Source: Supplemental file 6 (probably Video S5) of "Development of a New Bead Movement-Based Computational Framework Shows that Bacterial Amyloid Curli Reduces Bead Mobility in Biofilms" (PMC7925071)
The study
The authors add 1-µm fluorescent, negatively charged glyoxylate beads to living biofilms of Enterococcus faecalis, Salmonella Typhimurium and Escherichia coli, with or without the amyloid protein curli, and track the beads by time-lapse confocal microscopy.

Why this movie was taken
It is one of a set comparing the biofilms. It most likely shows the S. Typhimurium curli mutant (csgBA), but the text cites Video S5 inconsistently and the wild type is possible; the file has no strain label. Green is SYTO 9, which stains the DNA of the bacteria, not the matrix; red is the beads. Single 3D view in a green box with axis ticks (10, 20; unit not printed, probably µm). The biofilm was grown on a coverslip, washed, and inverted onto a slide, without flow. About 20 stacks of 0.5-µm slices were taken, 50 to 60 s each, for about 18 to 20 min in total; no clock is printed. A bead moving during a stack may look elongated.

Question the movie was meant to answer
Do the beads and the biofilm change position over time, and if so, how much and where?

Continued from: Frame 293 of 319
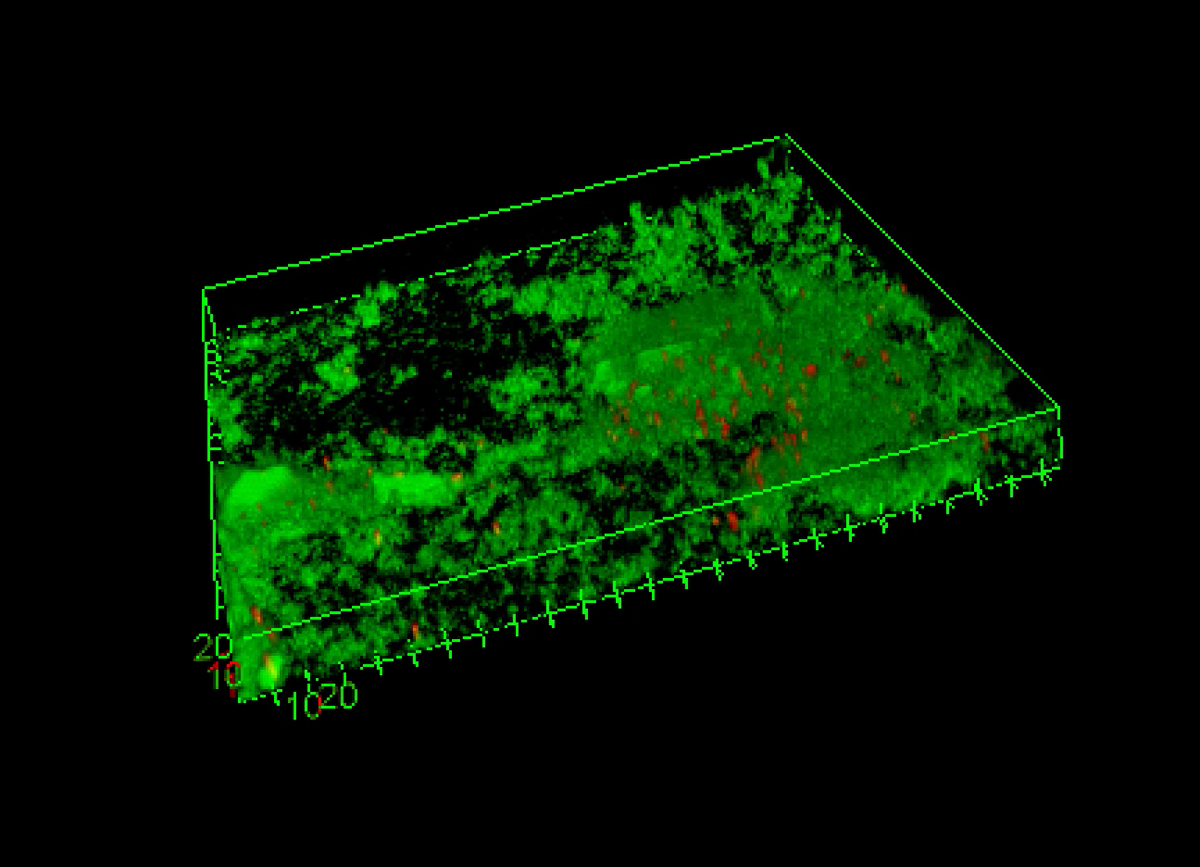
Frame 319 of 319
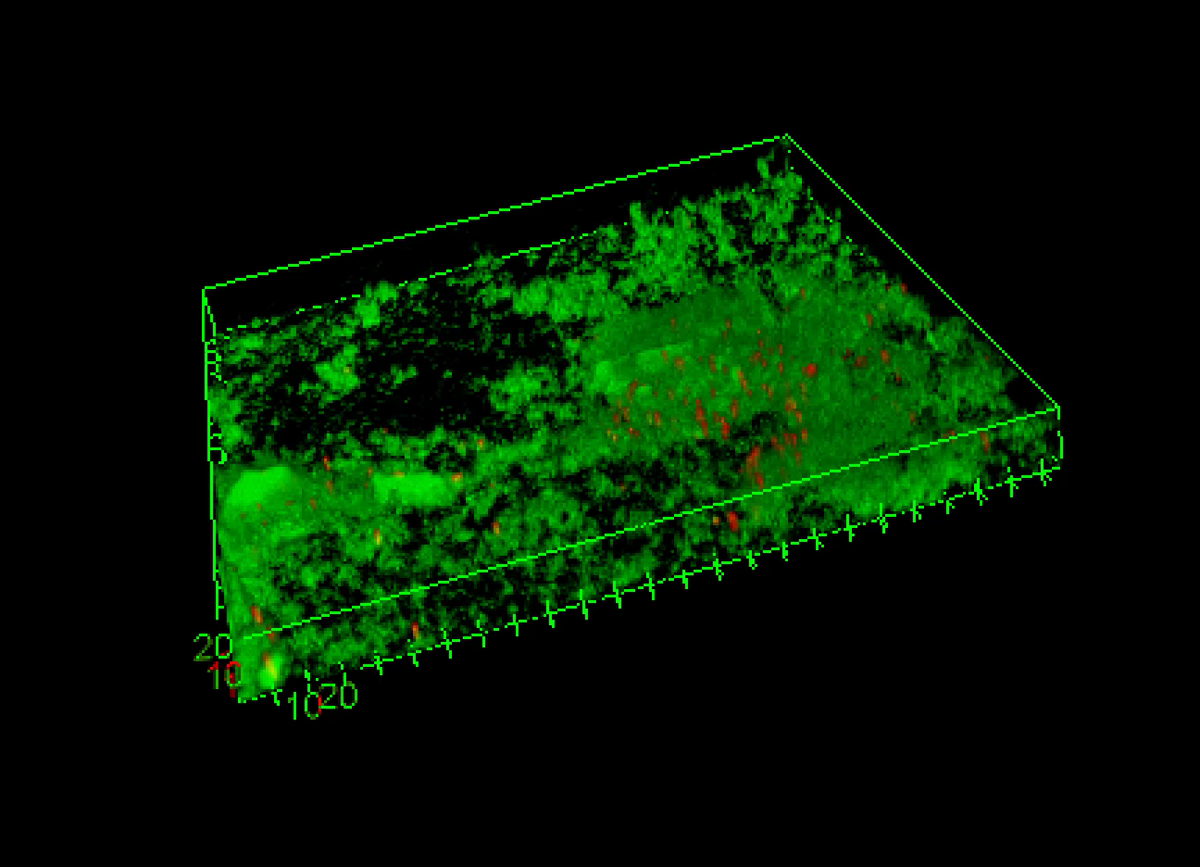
The biofilm ends with its cells and beads still held together. These closing frames add no later moment: the display steps back to the stack taken about a minute before the last one, so the record covers about 16 to 19 minutes of the community's life and the tiny return of beads and facet is a replay, not elastic recoil.

Over that record no tracked bead jumps between stacks, and nearly all keep their neighbours. The movement that does occur is slow, steady and shared: about 0.05 µm per minute for most beads and cells and about 0.1 µm per minute in the near corner. Some beads high on the largest mound fade too far to follow, so their final position is unknown. Submicrometre rattling and vertical motion remain possible.

Attachment probably outlasts the recording, through adhesion, trapping or both. Whether curli contributes cannot be judged from one unlabelled biofilm; that needs the matched strain and quantitative tracking.

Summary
Bacteria in this surface-attached community (probably *S.* Typhimurium csgBA, wild type not excluded) hold one another and the glass through an unstained matrix. The added beads report whether their surroundings flow. At the start, cells form a patchy lawn with nearly bare gaps and several dense mounds, and beads cluster on the largest mound. Twenty stacks, about 50 to 60 s apart, cover roughly 16 to 19 minutes; the closing frames repeat the next-to-last stack. Throughout, mounds, lone clumps and beads keep the same arrangement. A free 1-µm bead would have diffused tens of micrometres, so these are probably adhering, trapped or both.

The system is nearly still, not wholly so. Cells and beads creep slowly together in one direction, farthest in the near corner beside the left-hand mound. Beads on the upper part of the largest mound fade, some almost to nothing, as its bright facet narrows and becomes patchy. SYTO 9 rises modestly in the lawn while it dims on the left-hand mound top, so bleaching alone does not explain the changes; a small shift in imaged depth may contribute.

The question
Beads and biofilm barely change position, and this movie answers the question partly. If ticks are 10 µm apart, most lawn and mound beads, and the cell patches around them, shift about 0.5 to 1 µm over the record, steadily and mostly in one direction, as drift of the sample or stage would produce. The largest shift is in the near corner, where beads and an overlapping SYTO 9 spot move together by about 1.7 µm, building gradually rather than in a jump. No tracked bead wanders independently by more than a fraction of its width from one stack to the next. Vertical motion, submicrometre rattling, beads that fade from view and any effect of curli remain unanswered without tracking in the raw stacks and a matched strain.

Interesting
1. The near corner moves about twice as far as most of the field. This could be local creep of a loosely anchored patch carrying its beads, although stage drift, slight rotation or clipping at the edge of the volume could contribute. Confidence in the difference is moderate, in a biological cause low. Tracking raw stacks against glass-fixed beads, with and without applied shear, would test it.

2. Beads on the upper part of the largest mound fall to about half their peak signal and nearly a third go below 40%, while some at its front and in the lawn hardly dim. Uniform bleaching would not produce this pattern. The imaged depth may be shifting, the mound settling, or beads becoming covered by cells. Confidence in the uneven fading is moderate to high, in a biological cause low. Deeper stacks with a glass reference and stable-dye beads would separate these.

3. Beads crowd the largest mound but are sparse on the bright smaller ones. Mounds may differ in matrix chemistry or surface trapping, though uneven settling or burial could do the same. Confidence in the pattern is moderate, in the cause low. Repeated bead additions with cellulose staining would test it.

